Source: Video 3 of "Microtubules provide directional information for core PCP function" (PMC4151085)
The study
The authors work on planar cell polarity, the alignment of epithelial cells within the plane of the tissue, in the developing Drosophila wing. They ask how the polarity of single cells is lined up with the axes of the whole wing, and they film a core polarity protein, Dishevelled (Dsh), in living pupae.

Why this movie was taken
It is one of two example movies of Dsh in pupal wing cells at 24 h after puparium formation; no mutation or treatment is stated for it. The single grey channel is Dsh::GFP, seen by confocal microscopy through a window in the pupal case, at the level of the adherens junctions. The paper takes internalised Dsh::GFP spots to be vesicles. One panel; 73 frames, 5 s apart, with a printed clock running from 00:00 to 06:00 (min:s). In the matching figure proximal is left and anterior is up; the movie is probably oriented the same way. No scale bar is printed in the frames shown.

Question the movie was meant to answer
Do Dsh::GFP vesicles move within these cells, and if so, along what paths, in which directions and how steadily?

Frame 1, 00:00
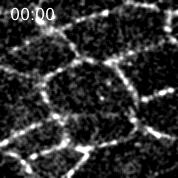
The pupal wing epithelium is a sheet of cells joined by adherens junctions, and here Dsh::GFP marks where Dishevelled sits at that level. In other work on this tissue, Dishevelled binds Frizzled on the distal side of each cell. This complex faces Vang and Prickle on the proximal side of the next cell, with Flamingo bridging the two membranes. Feedback across the junction reinforces the asymmetry, but needs a cue to align it with the wing. One candidate is directed transport, in which vesicles carrying Frizzled, Dishevelled and Flamingo travel along subapical microtubules lying roughly along the proximal-distal axis. The movie tests whether such vesicles move, and whether their paths have a bias.

At this moment most Dishevelled is at the cell borders, in uneven clusters rather than a smooth belt. The central cell has strong signal on its distal border, while a faint line along its posterior side is probably a Dishevelled-poor junction. Other borders running along the proximal-distal axis are bright, so polarisation looks incomplete, and light microscopy cannot say which neighbour owns a shared cluster. Two compact spots lie inside the central cell, in its distal half and clear of the junctions. They are candidate vesicles, but a single frame cannot show whether they are moving.

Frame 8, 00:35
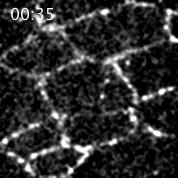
Over these 35 seconds the Dishevelled spots in the central cell stay essentially parked. Both keep their places relative to the distal border and to each other, apart from a slight shift shared with the junctions. A third spot, in the distal neighbour just inside its anterior-proximal corner, is equally persistent. Reappearing at the same sites in successive frames makes them real structures rather than noise, but does not prove they are vesicles.

Microtubule motors in other cells typically move cargo at a few tenths of a micrometre to a micrometre per second, so continuous transport should have produced an obvious displacement. If these are vesicles, they are probably paused or tethered, perhaps on a microtubule or in the dense subapical cortex; free diffusion should make them wander more. Their brightness fluctuates without a trend, perhaps from slight movement in depth.

The main border clusters also hold their positions, consistent with stable junctional complexes. No directional bias can be judged yet.

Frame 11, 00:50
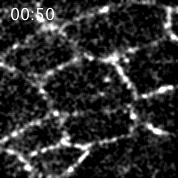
Dishevelled spots remain parked for another 15 seconds. Both spots in the central cell keep their places once the small drift shared with the junctions is discounted, and the spot in the distal neighbour stays beside the same corner, perhaps marginally closer to the border but by too little to count as transport. Fifty seconds without a run favours tethering or a long pause over free diffusion, though back-and-forth movements below the resolution would be missed.

The two spots no longer change brightness together: the posterior one has faded since 00:40, while the anterior one dimmed and then recovered. A whole-field focus change would tend to affect both, so each probably shifts slightly in depth on its own, with noise adding to the flicker. The fading could precede loss of that spot from the focal plane, but it does not show that Dishevelled is being released.

The main distal-border clusters persist, and the central cell's posterior junction stays faint and patchy, supporting its reading as Dishevelled-poor.

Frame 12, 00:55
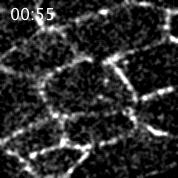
Dishevelled transport still shows no clear start. After allowing for the drift shared with the junctions, both spots in the central cell move only slightly. The posterior one shifts a little proximally, but by no more than its own blurred outline, so this could be a jiggle on a tether as easily as a first step. The spot in the distal neighbour stays at its corner. The posterior spot has brightened again while the anterior one has dimmed and looks drawn out, so the earlier fading was probably flicker rather than the start of its loss.

Where the central cell's posterior junction meets its distal border, the two small dots seen at 00:50 now seem joined in a tiny ring. This could be a fold of junctional membrane, a forming or docking endosome, or neighbouring clusters linked by noise. Only its persistence or detachment from the junction would support a vesicle. The main border clusters remain in place.

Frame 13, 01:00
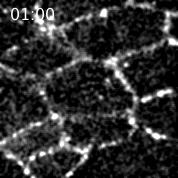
Dishevelled spots in the central cell still make no run. The posterior one does not continue the slight proximal shift noted at 00:55, so that shift was more likely jitter on a tether than the first step of transport. The spot in the distal neighbour sits slightly more posterior, but nearby junctional clusters shift the same way, so this is probably tissue movement carrying the spot along.

The tiny ring at the posterior end of the distal border has not lasted: a short bar on the junction and a faint dot beside it now occupy the site, with no compact spot seen leaving. This weakens the endosome reading and favours neighbouring clusters or a membrane fold briefly resolved as a ring, though a vesicle leaving the focal plane would be missed.

Faint Dishevelled signal now bridges the gap just anterior to that site, while a border cluster farther distally looks more beaded. Over five seconds, slight changes in depth explain both more readily than Dishevelled being recruited or lost.

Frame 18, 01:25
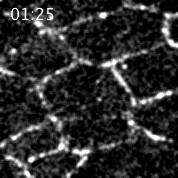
The anterior Dishevelled spot in the central cell has probably started to move, the first candidate transport here. It stays put until about 01:10, then shifts in the same direction in each of the next three five-second intervals, most strongly between 01:20 and 01:25. It ends about a tenth of a cell length away, mainly proximal with a slight anterior component. The posterior spot and the one in the distal neighbour follow only the shared drift, so tissue movement cannot explain it.

A start after a long pause, followed by steps on one heading, fits a tethered vesicle engaging a motor, perhaps on a subapical microtubule. It is much fainter at 01:25, however, so the old spot may instead have left the plane and another appeared nearby. The next frames should show whether the path continues. One proximal run neither establishes nor refutes a distal bias.

At the posterior end of the distal border, the faint bridge was lost and a loop briefly returned, favouring depth flicker at a junctional fold or cluster over a departing endosome.

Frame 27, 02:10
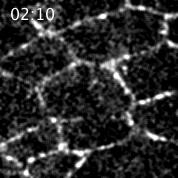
The anterior Dishevelled spot in the central cell carries on along the same straight heading for only ten more seconds, then parks. By 01:35 it has gone another 8% of a cell length, mainly proximal and partly anterior. The whole run from 01:10 covers about 17% of a cell length in 25 seconds. It then holds this place until about 02:05, and its return there as a compact, bright spot at 01:50 to 01:55 makes replacement by a different spot less likely. By 02:10 a faint, elongated patch lies about 4% of a cell length back toward the starting place, so the vesicle is probably slipping back, though blurring in depth could contribute.

The posterior spot takes one small step anteriorly and slightly distally at about 01:35, by roughly 4% of a cell length, and keeps its new place. The one in the distal neighbour stays put, so both central vesicles move relative to the tissue. If the cell is several micrometres long, the run averages only hundredths of a micrometre per second, slow for a continuous motor run. Brief steps, or a tether carried by shifting cortex or microtubule, would fit. Both central spots dim at 01:40 and again from 02:00, suggesting local depth changes. This one proximal path cannot establish a bias.

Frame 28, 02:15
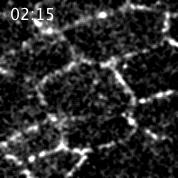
The vesicle candidate in the anterior of the central cell makes no further proximal progress. The drawn-out patch of 02:10 is now a compact spot at almost the same place once the shared anterior drift is removed. Its spacing from the posterior spot barely changes, and that spot has brightened again too. This favours both having briefly blurred in depth rather than broken up or released Dishevelled. The vesicle therefore appears paused, as expected of cargo that is tethered or between motor engagements. The spot in the distal neighbour also just follows the drift.

Around the central cell's posterior-proximal corner, the junctions look less sharp. The short border running posteriorly becomes a diffuse patch, while the cluster at its far end resolves into a three-way junction. So many changes within five seconds suggest a slight tilt or depth shift of the sheet, rather than Dishevelled redistributing. The small dots where the posterior and distal borders meet also rearrange, but no vesicle can be followed between them.

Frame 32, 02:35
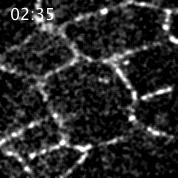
The two vesicle candidates in the central cell converge, and the long-parked posterior one now makes the clearest run so far. It begins creeping anteriorly soon after 02:15 and accelerates in each step. It covers about 16% of a cell length by 02:35, most of it in the last ten seconds, almost straight toward the place where the anterior spot first sat. The anterior spot, faint from 02:20, moves distally by about 5% of a cell length, retracing part of its earlier outward path. By 02:35 the two lie side by side, their spacing cut by about half in ten seconds.

The posterior spot's path runs mostly across the proximal-distal axis. A motor run, a swinging microtubule or a shared tether drawing both vesicles to one place would fit. Its steps grow gradually along one line, which makes one spot leaving the plane while another appears less likely, though a swap during the last, largest step cannot be excluded.

The spot in the distal neighbour nearly vanishes at 02:25 but returns at its corner. The short border at the posterior-proximal corner sharpens at 02:30 and then weakens again, supporting depth shifts there over Dishevelled redistribution.

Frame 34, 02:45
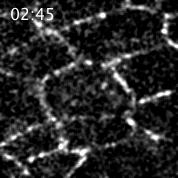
The two vesicle candidates in the central cell now look like one. The side-by-side pair becomes a V-shaped patch at 02:40, then a single compact, slightly elongated spot. The whole sheet shifts posteriorly between 02:40 and 02:45. Once that is discounted, this spot lies very near the distal member of the pair, so there is little net transport. Fusion, or two vesicles overlapping on a shared tether or microtubule, would fit, but so would the proximal one leaving the plane. The remaining spot is not clearly brighter than its predecessors, so their Dishevelled cannot be shown to have been pooled. From here, individual identities are uncertain.

The spot in the distal neighbour fades strongly at its corner without moving away, as it did at 02:25, so a depth change is likelier than Dishevelled release. The Dishevelled-poor posterior junction re-emerges as a faint row of dots while part of the distal border dims. With the sheet shifting, a change in tilt or depth explains this better than Dishevelled moving between borders.

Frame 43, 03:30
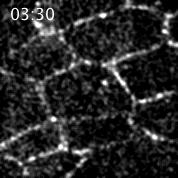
The Dishevelled vesicle candidate in the central cell remains single, and it settles where the anterior spot sat at the start of the movie, to within about 2% of a cell length. Both candidates had been converging on this place, so it may be an anchoring site. The spot stays nearly parked until 03:10, then creeps anteriorly by about 5% of a cell length in 20 seconds, holding nearly the same distance from the distal border. That exceeds its jitter but is too slow for a sustained motor run; a tethered vesicle, or one carried by a shifting cortex or microtubule, fits better.

The spot is now brighter on average than either earlier one: about 1.3 times the anterior spot's early signal and 1.7 times that of each spot in the minute before they met, although the field has bleached. No clear second spot returns in 45 seconds. Two vesicles fused or held together therefore fit better than loss of one from the plane, though a better-focused single vesicle could also look brighter.

The distal neighbour's spot returns to its usual corner, clearest at 02:55 and 03:10, but only at roughly half its earlier strength. A lasting depth change, bleaching or loss of Dishevelled are all possible. The central cell's posterior junction stays Dishevelled-poor, while most main border clusters persist.

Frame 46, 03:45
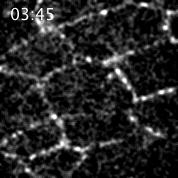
The vesicle candidate in the central cell now heads toward the distal border, the first clear net distal displacement by this spot since the two candidates merged at 02:45. Measured against the junctions, it steps distally by 03:35, barely moves by 03:40, then shifts anteriorly and distally by 03:45. It covers about 7% of a cell length, closing roughly two-fifths of its gap to the border without touching it.

Fifteen seconds of consistent direction exceeds the earlier jitter, so brief motor steps along a microtubule are plausible. The average is still only hundredths of a micrometre per second for a cell several micrometres long, so cargo carried by shifting cortex also fits. After the earlier proximal run, this hints at movement both ways rather than a fixed bias.

The distal neighbour's spot weakens further at its corner as that cell's anterior border breaks into dots and a border farther posterior brightens, probably a tilt or depth change rather than Dishevelled exchange.

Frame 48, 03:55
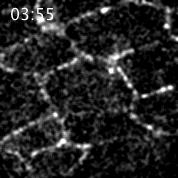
The vesicle candidate in the central cell continues anteriorly, extending the movement from 03:40 to 03:45. After allowing for the drift shared with the junctions, it advances in both five-second steps, by about 4% of a cell length in total, with a slight distal component only in the second. Because the distal border slants, this still narrows the gap by roughly a quarter, bringing the spot near the border's anterior end without contact. The vesicle therefore has a consistent heading, but mostly across the proximal-distal axis. An oblique microtubule could guide it, but such slow progress also fits cargo carried by cortical flow. It ends compact and bright; delivery to the junction is not seen.

The central cell's anterior border sharpens, and the isolated dot there at 03:45 becomes a short junctional segment, so it was probably a border cluster rather than another vesicle. Its posterior junction briefly strengthens at 03:50 and then fades, again favouring a depth change over Dishevelled recruitment.

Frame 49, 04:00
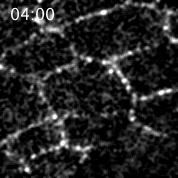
The vesicle candidate in the central cell edges closer to the distal border for another five seconds, still without contact. The whole sheet drifts posteriorly and slightly proximally, and the spot lags behind the junctions, so relative to them it moves about 2% of a cell length anteriorly with a slight distal component. That single step is close to its jitter. It matches the heading of the previous steps, though, and narrows the remaining gap by roughly a quarter.

The spot stays bright, compact and separated from the border by a thin dark gap, so the vesicle has not visibly fused or handed over Dishevelled. Slow tethered movement in the cortex or short motor steps along an oblique microtubule both still fit.

The distal neighbour's spot, weak since 02:45, can no longer be told from that cell's background at 03:55 or 04:00. It was never seen to move away, so it has left the plane, bleached or lost its Dishevelled in place.

At the nearby anterior-distal corner, the large cluster dims while a dot just proximal to it, on the anterior border, brightens. With the adjoining border ends also sharpening into a clearer three-way junction, a small depth change is likelier than Dishevelled moving between them.

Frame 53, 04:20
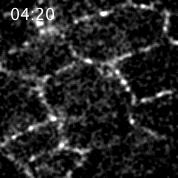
The vesicle candidate beside the central cell's distal border stops advancing, then loses its compact form. From 04:00 to 04:15 it stays parked relative to the junctions, just short of the border's anterior end, so its slow anterior-distal approach ends in a pause rather than visible docking. By 04:20 only a faint, irregular loop remains, with one patch near the old site and an arm reaching proximally toward the anterior border.

The vesicle could be tubulating or breaking up, but one frame cannot separate this from a slip in depth with noise linking neighbouring signals. Similar blurs earlier reversed within seconds. Dots on the distal border sharpen at 04:20, including one near the lost spot, but others far from it sharpen too, so refocusing explains this better than delivered Dishevelled.

The strong cluster at the central cell's posterior-proximal corner persists while its adjoining borders flicker between smooth and beaded, consistent with a stable junctional complex viewed at slightly varying depths.

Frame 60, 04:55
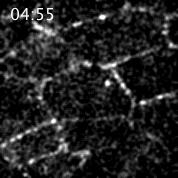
The vesicle candidate in the central cell snaps back from the distal border within five seconds, then slowly returns. The faint loop of 04:20 is gone by 04:25, when a compact, bright spot lies about 13% of a cell length posterior and slightly proximal to the loop's brighter patch. That is the same place, to within about 1% of a cell length, where the spot rested before 03:10. No spot occupied it during the approach, so if this is the same vesicle it has returned to a preferred site, lasting breakup is unlikely and the earlier pause was not capture at the junction. A second vesicle entering the plane cannot be excluded.

After overshooting by about 4% of a cell length by 04:30 to 04:35, the spot creeps anteriorly and slightly distally relative to the junctions. By 04:55 it has regained about 10% of a cell length and closed roughly two-fifths of the gap, still without contact. Advance and retreat lie on one straight line running mostly anterior-posterior. A slow pull against an elastic tether that recoils, or weak alternating motors on a single microtubule, fits better than one-way delivery.

At 04:55 the central cell's anterior border blurs while its Dishevelled-poor posterior junction becomes a nearly continuous faint row, suggesting sheet tilt rather than Dishevelled exchange.

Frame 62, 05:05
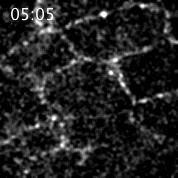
The vesicle candidate in the central cell speeds up, renewing its approach to the anterior end of the distal border. It advances in both five-second steps, well beyond the drift shared with the junctions, covering roughly 9 to 10% of a cell length in ten seconds. It needed the previous 20 seconds to cover that distance. The movement is mainly anterior, with a modest distal component in the second step, and closes over half of the remaining gap to the border without clear contact.

This path overlies the approach before 04:15, so the vesicle may be re-using an oblique microtubule or be held to a tether that swings along the same path. Motor steps are now more plausible, though the average is still only hundredths of a micrometre per second for a cell several micrometres long, and a retreat could follow again.

The blurred patch on the anterior border resolves into a three-way junction while the posterior junction and the borders around the posterior-proximal corner fade or break up, supporting sheet tilt rather than Dishevelled exchange.

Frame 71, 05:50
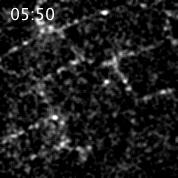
The vesicle candidate in the central cell breaks off its approach and again falls back from the distal border in a single five-second interval. At 05:10 it is fainter and barely separated from the border's anterior end. By 05:15 a compact spot lies about 12% of a cell length away, mainly posterior and slightly proximal, and by 05:20 it has gone a little farther, about 16% in all, while nearby border clusters hardly move. It then stays parked until 05:50, at the same resting place it occupied before both approaches.

If this is the same vesicle, the near contact did not capture it. Slow approach, quick return and arrival at one site now appear twice. The retreat is several times faster than the advance, at least about a tenth of a micrometre per second for a cell several micrometres long. A stretched tether recoiling to its anchor fits well; a swinging microtubule or a brief motor run remain possible. Even so, the vesicle could have left the plane or fused at the border while another appeared, since it dimmed just beforehand.

This favours halting, bidirectional movement over steady distal delivery, though one candidate cannot establish a bias for the tissue. The proximal border sharpens around 05:30 to 05:35, then fragments while major clusters persist, consistent with depth changes.

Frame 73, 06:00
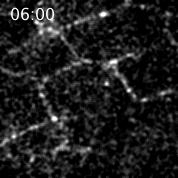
The Dishevelled vesicle candidate in the central cell ends the movie parked, so the quick retreat before 05:20 is followed by about 40 seconds without a run. From 05:50 to 06:00 it shifts posteriorly by about as much as the junctional clusters around it. Any leftover distal movement is about 1% of a cell length, within its jitter. It stays compact and clear of the distal border, somewhat dimmer, with no visible delivery of Dishevelled. The distal neighbour's spot has not come back since 04:00.

The proximal border is a nearly continuous row again, and the oblique junction meeting the anterior border sharpens into a thin line, so the earlier fragmentation was probably a depth change. Even with its other borders sharper, the cell's posterior junction stays barely visible, supporting its reading as Dishevelled-poor.

Over six minutes, this candidate, if it is one vesicle, shows long pauses, slow advances and quick reversals. Its movement since 02:45 has kept to one line lying mostly across the proximal-distal axis, and it ends where the anterior spot began. That fits a vesicle anchored by a tether and intermittently pulled by motors; a small distal bias would need many pooled tracks to detect.

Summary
Dishevelled and its partners form asymmetric complexes across junctions; vesicle transport along microtubules is one proposed cue aligning them with the wing. Here, most Dsh::GFP stayed in discrete border clusters, many persisting for minutes, while the central cell's posterior junction stayed faint. Flicker and late fading of posterior borders probably reflect tilt, depth change and bleaching rather than Dishevelled exchange.

Two candidate vesicles in the central cell were parked until about 01:10. The anterior one then ran proximally and slightly anteriorly until 01:35, parked, and moved back after 02:05. The posterior one ran anteriorly from 02:15 to 02:35. Both converged on the anterior spot's original place, where a single, on average brighter, spot remained, through fusion, overlap or less probably loss from the plane. From there it twice approached the distal border's anterior end slowly (03:10 to 04:05, 04:35 to 05:10) and was twice found back near its resting place within five seconds (by 04:25 and 05:15), then stayed parked to 06:00. No delivery to a junction was visible. A third spot stayed near one corner of the distal neighbour, weakened from 02:45 and was lost by 04:00.

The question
Partly. Vesicle candidates do move relative to the junctions, but haltingly: long pauses, runs averaging hundredths of a micrometre per second (assuming a cell several micrometres long) and quicker retreats of at least about a tenth. Two straight paths were used, meeting at one site. The first ran proximally and somewhat anteriorly, out and back (01:10 to 01:35, 02:05 to 02:45). The second, used by the posterior spot and then by the merged one, spanned over a third of a cell length and lay mostly across the proximal-distal axis, about 70 degrees from it. The final spot lies within 1% of a cell length of the anterior spot's starting place, so there is no net distal transport if it is the same vesicle. Identity is uncertain after 02:30, microtubules are unlabelled, and one or two tracks cannot reveal or exclude the slight distal bias reported from pooled Frizzled and Dishevelled movements in the proximal wing (PMC8061702).

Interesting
1. The candidate vesicle twice approached the distal border slowly along one line, then reappeared 12 to 13% of a cell length away within five seconds, near the same resting site. This sawtooth could mean an elastic tether anchored there and stretched by a motor. High confidence in the pattern, low in the mechanism, since vesicles may have been swapped. Test: faster volume imaging with labelled microtubules, then motor inhibition or microtubule depolymerisation.

2. Two spots became one (02:30 to 02:45), no clear second spot returned, and the signal over the next minute was about 1.7 times that of each spot in the minute before. Vesicles may fuse or dock together, pooling polarity proteins. Moderate confidence that both contribute, low that they fused: focus also changes brightness. Test: two-colour Frizzled and endosome markers in fast volumes, with integrated intensity measured before and after.

3. The posterior junction stayed Dishevelled-poor while other borders running roughly along the proximal-distal axis carried clusters. Neighbouring cells may be unequally polarised at this stage. Fairly confident of the difference, unsure of the cause, given tilt. Test: volume imaging with a membrane marker, and mosaic labelling to assign clusters to cells.

